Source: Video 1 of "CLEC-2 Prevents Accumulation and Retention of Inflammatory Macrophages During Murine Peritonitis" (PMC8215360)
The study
The authors ask how CLEC-2, a receptor on platelets, affects inflammatory mouse macrophages through its ligand podoplanin, using cultured bone marrow-derived macrophages (BMDM) and mice with LPS-induced peritonitis.

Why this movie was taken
It is the control condition for a companion movie in which wild-type platelets (red) are added. BMDM from LifeAct-GFP mice were incubated with LPS (1 µg/ml) for 24 h, then imaged live by diSPIM light-sheet microscopy. Green is LifeAct-GFP, which labels filamentous actin. No platelets are described for this movie and no red is seen in the first and last frames; the match to Supplemental Movie 1 rests on this and on the file number. Single panel, with one macrophage in the centre and part of another at the upper left. One frame per minute for about 1 h; the printed clock runs from 00:00 to 01:01, read as hours:minutes. Scale bar 10 µm.

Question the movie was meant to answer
What do the actin, the outline and the position of an LPS-treated macrophage do over an hour without added platelets?

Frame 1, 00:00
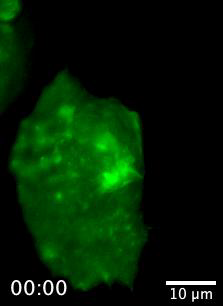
An inflammatory macrophage holds its shape and moves through its actin cortex: Arp2/3-branched networks push out lamellipodia and ruffles, myosin-bearing bundles pull on the edge, and small actin-rich podosomes grip the substrate. LifeAct-GFP binds filamentous actin, so its signal shows where filaments are dense, although thicker cell regions and unbound probe also add to it. LPS acts through TLR4. In other work, bone marrow-derived macrophages given LPS with interferon-γ adhere more strongly than unstimulated ones and are less motile than IL-4-activated ones (PMC3123187), a day of LPS increases patches of dorsal ruffling in macrophages (PMC8355319), and this LPS dose raises podoplanin (PMC5740111). Podoplanin links to actin through ezrin/radixin/moesin proteins, which is how platelet CLEC-2 could reshape the cell; this movie tests what the macrophage does without added platelets.

At the start the central macrophage is well spread, roughly 45 by 27 µm, and has no single obvious leading edge. Its outline is angular, with straight or slightly concave stretches between pointed corners, as expected of a cortex under tension between adhesions; an actin-rich band along one straight side is probably a contractile bundle. The densest F-actin is an off-centre mass with a spike reaching that side, perhaps a dorsal ruffle or folded membrane. Scattered puncta could be podosomes or endocytic actin; one frame cannot separate them. A neighbouring macrophage lies close by.

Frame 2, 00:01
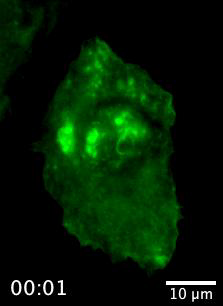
The macrophage keeps its spread size, about 47 by 27 µm, but its displacement is too large to be crawling. Its outline lies several micrometres away after one minute, whereas macrophages typically crawl about 1 µm/min or less. The neighbour appears shifted too, and finer detail is now resolved, so a sample shift with refocusing is likely, and some structures may simply have come into view.

Within that limit, F-actin is now concentrated in two elongated masses and a third cluster beside a thin curved rim 3–4 µm across. Branched actin can build and dismantle ruffles within a minute, so these could be dorsal ruffles, with the rim perhaps a macropinocytic cup or vacuole. Puncta near the narrow end resemble podosomes but could be small ruffles. Fine spikes along the margin suggest small protrusions or retraction fibres. The straight edge band is no longer evident, so my contractile-bundle reading is weaker.

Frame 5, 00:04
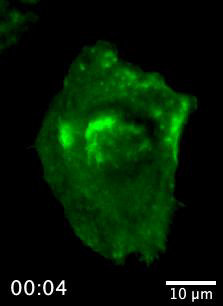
The macrophage is rebuilding its ruffles from minute to minute while its body stays in place, so its actin turns over without net migration. Two of the three central F-actin masses at 00:01 merge into an irregular chain by 00:02. At 00:03 they become a smaller cluster with a closed ring about 3 µm across, and at 00:04 a curved band replaces it. This speed fits Arp2/3-driven dorsal ruffling, and the brief ring strengthens the macropinocytic-cup reading, although I cannot link it to the earlier rim or see fluid uptake.

The margin remodels locally. One shoulder pushes out roughly 3 µm in each of the last two minutes, and in the second of them F-actin gathers along some 13 µm of the edge below it. This could be a folding ruffle or, since the edge is slightly concave, a bundle under tension. The opposite end loses its pointed tip after 00:02, becoming ragged as if adhesions were releasing. The neighbour's margin recedes several micrometres while the central cell stays put, so retraction is likelier than a sample shift.

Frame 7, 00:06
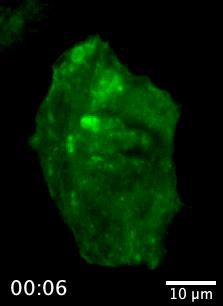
The macrophage keeps dismantling and rebuilding F-actin assemblies within a minute or two while its body stays put, so its protrusions are exploratory rather than migratory. The side shoulder draws back about 3 µm, and the F-actin beside it shrinks to a patch by 00:05 and is gone by 00:06. Such a short life favours a ruffle that folded and collapsed over a stable contractile bundle. The central curved band breaks into compact patches, then one main patch and a small streak, as expected when branched actin disassembles and its monomers are reused.

Protrusion shifts to the narrow end, which pushes out a tip by 00:05 and then broadens to one side by about 3 µm. A closed F-actin ring nearly 3 µm across appears there at 00:06, probably another macropinocytic cup or a circular ruffle. The opposite end's ragged margin becomes smooth without retreating, so my reading of adhesion release there now looks wrong; small ruffles or protrusions fit better.

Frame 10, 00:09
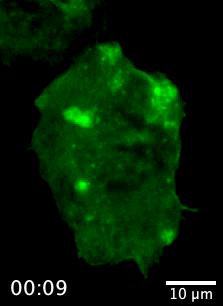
The macrophage reaches out and withdraws within about two minutes, so its cortex can drive large protrusions without platelets, though none yet moves the body. By 00:08 the narrow end has lengthened by roughly 8 µm into a broad process that meets or overlaps the neighbour, and by 00:09 it has drawn back. That is fast for actin polymerisation alone, and part of the process may belong to the neighbour. The neighbour's margin then advances several micrometres, leaving only a narrow gap. Contact-induced withdrawal is possible, but one encounter cannot establish it.

F-actin assembly also shifts again. The ring at the narrow end is gone by 00:07, while two central masses enlarge and then shrink. At the side shoulder, a thin margin curls at 00:08, followed by an F-actin cluster about 6 by 9 µm, consistent with a lamellipodium folding back into a ruffle. The slender spikes on the side and at the opposite end are probably filopodia or retraction fibres.

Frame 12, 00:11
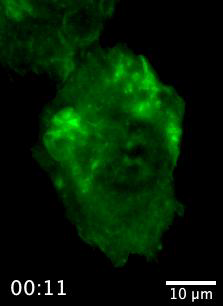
The macrophage shifts its ruffling to its two opposite flanks while the far end narrows, so the cortex is redistributing activity without moving the whole body. On the flank nearer the neighbour, one compact F-actin mass lengthens into a bent band by 00:10, as the margin below pushes out about 2 µm. By 00:11 it is a rounded, folded patch of roughly 7 by 10 µm, probably a dorsal ruffle or large cup. The opposite shoulder's cluster condenses around a small dark centre at 00:10, then splits into patches and an edge band, again fitting rapid branched-actin turnover; a closing cup is possible, but no vesicle can be followed.

At the far end, the corner on the neighbour's side retracts about 5 µm, leaving a tapered tip. The neighbour advances until its margin abuts or overlaps the narrow end. That end does not recoil, which weakens the contact-induced withdrawal reading, although a slower response remains possible.

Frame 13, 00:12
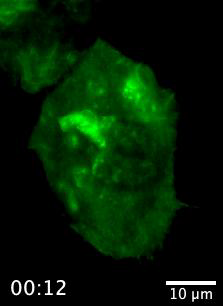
The macrophage carries its strongest ruffling inward from the flank, with no matching advance of the body. The folded patch near the neighbour becomes a curved F-actin band about 10 µm long, centred 3–4 µm closer to the middle and leaving a thin, dim lamella outside it. This probably reflects an Arp2/3-driven dorsal ruffle sweeping centripetally, although one patch could have disassembled as another formed. The band's open curve gives no evidence of a closed cup.

The opposite shoulder loses its edge band and pulls in 1–2 µm, while its scattered patches give way to one main mass further in. A blunt lobe lower on that side is replaced by a slender spike, probably a retraction fibre. The far end's tapered tip also withdraws, so the narrowing there was brief.

The neighbour draws back beside the narrow end, opening a gap, while another part of its margin advances. The central cell keeps a pointed tip there, so contact-induced withdrawal, if present, is the neighbour's.

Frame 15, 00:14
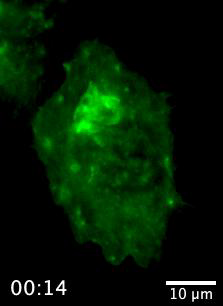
The macrophage consolidates its strongest actin assembly into one folded structure, consistent with a dorsal ruffle curling towards a cup. By 00:13 the curved band has become a compact mass with a hooked tail. By 00:14 the tail has largely dissolved and the mass has opened into a patch about 9 by 10 µm, with a near-complete F-actin loop 4–5 µm across. The loop could be a macropinocytic cup or simply folded membrane; no internalised vesicle is visible. The patch lies nearer the narrow end than the band did, so the centripetal sweep I suggested did not continue.

The shoulder's F-actin mass disappears within a minute as its margin flattens, probably by ruffle collapse. The far end pushes out 1–2 µm and becomes scalloped, which could reflect local protrusion between pinned or retracting stretches. The flank spike persists and gains an F-actin punctum at its base, a possible adhesion site. The neighbour withdraws several micrometres, while the narrow end broadens rather than recoils; the body stays put.

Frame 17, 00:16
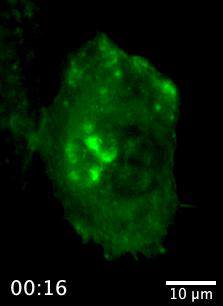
The macrophage breaks up its large ruffle and reassembles F-actin deeper in the cell, consistent with fast branched-actin turnover. By 00:15 the folded patch is replaced by separate foci, mostly several micrometres farther from the narrow end. By 00:16 fewer remain, one a crescent 3–4 µm across, beside a dim, rounded area that is probably the nucleus. The crescent could be a macropinocytic cup or collapsing ruffle; the foci could also be actin on newly internalised vesicles, but no uptake can be followed.

The margin between the narrow end and the shoulder bulges out about 4 µm, probably as a lamellipodium, and F-actin gathers at the shoulder by 00:16. The far end retracts 1–2 µm, its lobes replaced by fine spikes resembling retraction fibres. This is a slight shift toward the narrow end, not yet sustained migration. The flank spike persists without its basal punctum, weakening my adhesion-site reading. The neighbour reaches down and meets the central cell's flank, where a thin bridge appears by 00:16.

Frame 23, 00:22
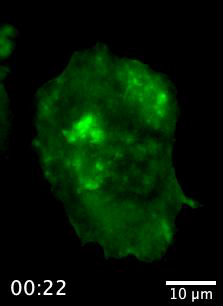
The macrophage keeps one stable site of F-actin assembly beside the probable nucleus while its margin ruffles and remodels, so turnover is fast but the body gains no net migration. The central foci change from clumps to a beaded string by 00:18, then a forked mass, then a compact patch, without leaving that region. Such persistence fits repeated ruffling, or actin on vesicles clustered near the nucleus, better than one travelling ruffle.

The shoulder forms a ruffle loop at 00:17 that fades by 00:19; a patch about 10 by 13 µm then appears in the last minute, probably a new dorsal ruffle or folded lamellipodium.

The neighbour's bridge breaks by 00:18 and its margin withdraws. The central cell spreads about 5 µm into that side, while its narrow end blunts, again without recoiling.

From 00:20 the flank spike gains a broad, tapering base, with a concave margin above it. This suggests an anchored point under tension, partly restoring my adhesion-site reading.

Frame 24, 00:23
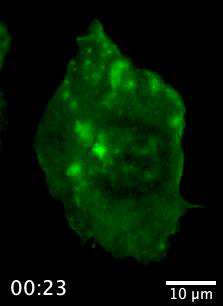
The macrophage shifts protrusion back to its narrow end while breaking up its large ruffles, so its cortex reallocates actin within a minute without moving the body. The narrow end extends about 4–5 µm into a pointed process containing a dozen or so small F-actin puncta. These could be podosomes gripping new substrate or endocytic actin, though sharper focus at the ventral surface might also reveal them.

The shoulder patch gives way to an elongated streak about 5 µm long, smaller foci and a thin edge band, consistent with ruffle collapse and branched-actin disassembly. The margin between shoulder and narrow end draws in 1–2 µm, while the margin below the shoulder pushes out about 2 µm. The compact patch beside the probable nucleus splits into three foci, still within that region.

The flank spike keeps its tip nearly in place, but its base slims and the concavity above it fills in. An anchored tip remains plausible, whereas strong tension there now looks transient.

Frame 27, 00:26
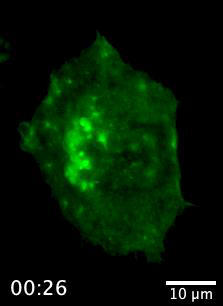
The macrophage gathers its F-actin beside the probable nucleus while its narrow end retreats 2–3 µm, so actin is again redistributed with little body movement. The three central foci become a chain of clumps with a sharp linear streak at 00:24, then two clusters, and by 00:26 a beaded band about 15 µm long. This supports a persistent site of dorsal ruffling, or of actin on clustered vesicles.

The flank facing the neighbour pushes out a 3 µm lobe by 00:25, which gains small F-actin loops by 00:26. A ruffle or forming cup is likely; a bleb rebuilding its cortex is possible.

The opposite flank bulges as an F-actin edge band thickens, then draws in about 2 µm as the band thins, resembling a ruffle folding back.

Most narrow-end puncta disappear within a minute, weakening my podosome reading. The spike's tip moves inward, so its anchorage also looks less secure. The neighbour recedes further.

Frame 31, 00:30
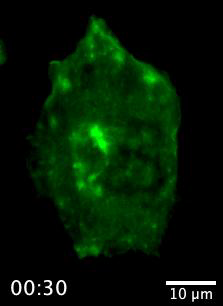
The macrophage extends its narrow end more steadily than before, by about 3 µm in four minutes, while the rear edge and probable nucleus stay in place. Polymerisation could drive this rate, but the cell is elongating slightly rather than migrating. The far end's neighbour-side corner pushes out several micrometres by 00:27, squaring off that end, and holds F-actin by 00:30.

Beside the probable nucleus, the beaded band breaks into open arcs, then an elongated loop with separate foci at 00:29. By 00:30 a dense streak about 6 µm long and smaller foci surround a dim area, partly bounded by a thin curved line also present a minute earlier. This could be a large macropinocytic cup or vacuole, or folded dorsal membrane; no closure or uptake is visible.

The flank lobe merges into a broad bulge by 00:27, then recedes to a dim, frayed lamella, favouring a ruffle over a bleb. The opposite flank's spike fades and is gone by 00:30, so any anchorage there was temporary.

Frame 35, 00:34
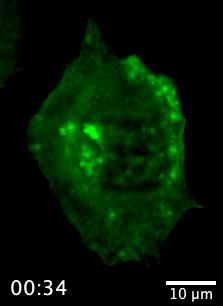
The macrophage reverses its narrow-end extension and assembles F-actin along the opposite flank, so protrusion switches sites again without moving the probable nucleus. The narrow end gains about 3 µm and fills with puncta by 00:32, then withdraws and slims to a spike as the margin beside it caves in. This undercuts the steadier elongation I described at 00:30. From 00:33 a looped F-actin patch forms at the shoulder, and by 00:34 a punctate band lines about 25 µm of that flank, which has advanced only 1–2 µm. A folding lamellipodium is likely; podosomes are possible.

Beside the probable nucleus, an F-actin arc outlines an area about 5 by 10 µm at 00:31, then breaks into clusters. A collapsing dorsal ruffle or a large vacuole could explain this; no uptake is seen.

A flank spike reappears at 00:31 and gains a tapered base by 00:34, suggesting that anchorage there can recur. The far end's neighbour-side corner retracts, tapering the cell, while the neighbour's margin re-advances without contact.

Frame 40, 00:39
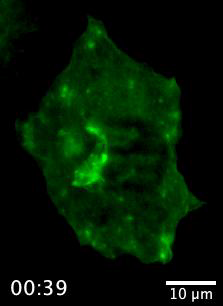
The macrophage organises its scattered central F-actin into one curved wall while its margin keeps ruffling, so turnover again produces no migration. A thin arc with clumps at 00:35 becomes a ring of foci by 00:37, then a continuous crescent about 12 µm long that thickens at one end by 00:39. Recurrence here since 00:30 suggests actin repeatedly assembling on a lasting boundary: a large cup or vacuole, or perhaps the nuclear surface. The dark streaks beside it may be light-sheet shadows, so my nucleus placement is less certain.

The opposite flank's punctate band breaks up within a minute, fast for podosomes, which usually last several minutes, and favours a collapsing ruffle. That margin later draws in about 2 µm. The spike below keeps its tip and regains a broad base, supporting a tensed anchor.

The narrow end fills its notch without advancing its tip, the neighbour-side flank pushes out a ruffled lobe of 2–3 µm, and the far end broadens. The neighbour recedes.

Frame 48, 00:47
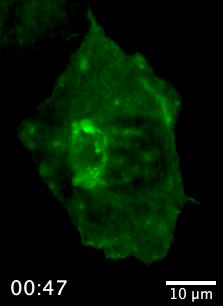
The macrophage keeps rebuilding F-actin around one stationary central domain, which suggests the boundary lasts while its actin turns over. The crescent splits into two clusters by 00:40, returns as arcs and foci, thins to a fine rim with two foci at 00:46, and by 00:47 almost encloses a dim oval of about 7 by 13 µm. A single macropinocytic cup usually closes within minutes, so this persistence weakens that reading. Ruffles around the raised nuclear region, or actin on a long-lived vacuole, fit better; without a nuclear label I cannot choose.

Along the shoulder, an edge band forms at 00:42 and is gone a minute later. Another at 00:46 is followed by a straight band about 10 µm long inside the margin, probably a ruffle folding back or a contractile arc. The flank spike loses its broad base as the margin withdraws, leaving a thin thread with its tip nearly in place, which supports an anchored retraction fibre. The narrow end retreats about 2 µm by 00:44, then extends a thin tip 3–4 µm as the neighbour re-advances without clear contact. The body stays put.

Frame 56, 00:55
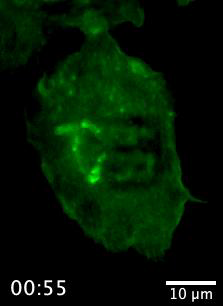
The macrophage now nearly encircles its central domain with F-actin, which remodels from minute to minute while the oval stays in place at about 7 by 12 µm. Clumps and inner folds at 00:48 and a partly open arc at 00:49 give way to a nearly closed ring by 00:50, which persists with a changing outline. A bar of F-actin reaches from it toward the neighbour-side flank by 00:54, and the opposite side opens at 00:55. A lasting boundary fits better than a single closing cup, but it could surround the nucleus, a long-lived vacuole or a patch of repeated ruffling; the dim, streaked area beside it remains another candidate for the nucleus.

Foci and loops 2–3 µm across appear in the neighbour-side flank at 00:50–00:51 and have largely gone by 00:52, resembling small ruffles or cups. The shoulder's straight band vanishes within a minute, favouring a ruffle over a contractile arc. The flank spike broadens and slims around a nearly fixed tip, again suggesting anchorage.

The neighbour's margin meets or overlaps the narrow end from 00:48–00:49 and stays close; a second process, probably from another cell, joins from about 00:51. The narrow end broadens without recoiling, with dense F-actin at the junction by 00:55. Contact or early adhesion is possible; the body still does not migrate.

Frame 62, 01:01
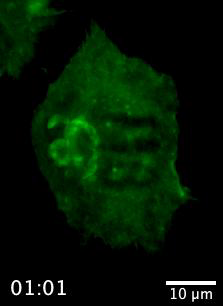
The macrophage re-closes the F-actin boundary around its central domain and builds new folds from it, ending the hour still ruffling in place. The open side fills in by 00:57 as dense clumps gather at both ends of the oval, and the clumps then thin into a more even wall. Folds form on its neighbour-facing side from 00:59, leaving a separate ring 4–5 µm across and a hook at 01:01. The ring is probably a new macropinocytic cup or circular ruffle, but no uptake can be followed. The lasting oval still fits repeated ruffling, actin around a nucleus or a long-lived vacuole.

The contact at the narrow end, about ten minutes old, thins to strands by 00:58–00:59 and has parted by 01:01 as the other cells' processes withdraw and the central tip stays. This argues against the stable adhesion I allowed, and so slow a withdrawal gives little support to a prompt contact response. An edge band at the shoulder lasts about a minute, and the flank spike shortens with F-actin at its base. The far end draws in about 2 µm in the last two minutes.

The cell ends about 46 by 29 µm, close to its starting size, with its centre only about 3 µm from where it lay at 00:01: without added platelets, its actin turns over rapidly but drives no sustained migration.

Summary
The LPS-treated macrophage works like an anchored cell with a restless cortex. Branched actin, probably Arp2/3-driven, builds ruffles that collapse within minutes, while adhesions, not labelled here, probably hold the body in place. In other work, macrophages given LPS for 24 h form patches of ruffles that travel over the dorsal surface (PMC8355319), which resembles the shifting assemblies here. After an early displacement of about 8 µm (00:00–00:01) that looks like a sample shift with refocusing, F-actin assembly moved between the shoulder, the neighbour-side flank and the centre. Folded masses formed and dispersed (00:09–00:16), a shoulder patch came and went (00:22–00:23), and a band lined one flank around 00:34, breaking up within a minute. The narrow end repeatedly extended and withdrew, including an apparent 8 µm excursion by 00:08 that may partly have been the neighbour. From about 00:30, F-actin gathered increasingly around one central domain, forming a crescent by 00:39, a nearly closed ring by 00:50 and an oval with an adjoining ring at 01:01. Neighbouring cells approached and withdrew, and from about 00:48 to 00:59 they touched or overlapped the narrow end. Protrusion in one place was offset by retraction there or elsewhere, so the cell stayed spread without migrating.

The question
Without described platelets, F-actin reorganised every minute, the outline changed locally by a few micrometres, and the body showed no sustained migration: after the initial shift, its centre ended about 3 µm from where it lay at 00:01. Overall size was similar at 00:00 (about 45 by 27 µm) and 01:01 (46 by 29 µm). Frames 00:09, 00:22, 00:34 and 01:01 show the same region occupied by a cell with different actin patterns and margins; 00:34 shows the narrow end drawn into a spike.

For this cell the movie answers clearly on turnover and outline, and reasonably on position, excluding the initial shift. It is only a partial answer for LPS-treated macrophages generally: there is one complete cell, no untreated comparison and no podoplanin signal, although the legend calls the movie representative of three experiments. In the companion movie a macrophage given platelets ends compact with radial spikes, but it already had long arms and spikes before platelets appeared, so one cell of each cannot show what CLEC-2 does.

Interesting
1. A lasting central actin boundary. Its F-actin remodels each minute, yet the oval recurs in place from about 00:47 to 01:01, opening briefly around 00:49 and 00:55–00:56. It could be repeated ruffling, actin around the nucleus or a long-lived vacuole. The dim area beside it may be the nucleus instead, but parallel streaks there look like light-sheet shadows. Persistence: fairly sure; identity: unsure. Image volumes with nuclear and membrane dyes plus fluorescent dextran, then inhibit Arp2/3.

2. A recurring flank spike. It disappears by 00:30 and returns at 00:31 near the same place. Its base broadens and slims while its tip mostly stays within about 2 µm from 00:34 to 00:59. A reusable adhesion or retained retraction fibre could explain this. Recurrence: fairly sure; anchorage: moderately. Label paxillin or talin, image the ventral surface and inhibit myosin II.

3. Unequal responses to contact. Neighbouring processes withdrew soon after brief apparent contacts (00:12, 00:18) but only after about ten minutes in the last one (00:48–00:59), while the central cell's narrow end mostly held. The varied delay weakens contact-induced withdrawal, and spontaneous ruffling may suffice. Low confidence. Track many pairs with membrane labels and compare withdrawal rates with and without contact.

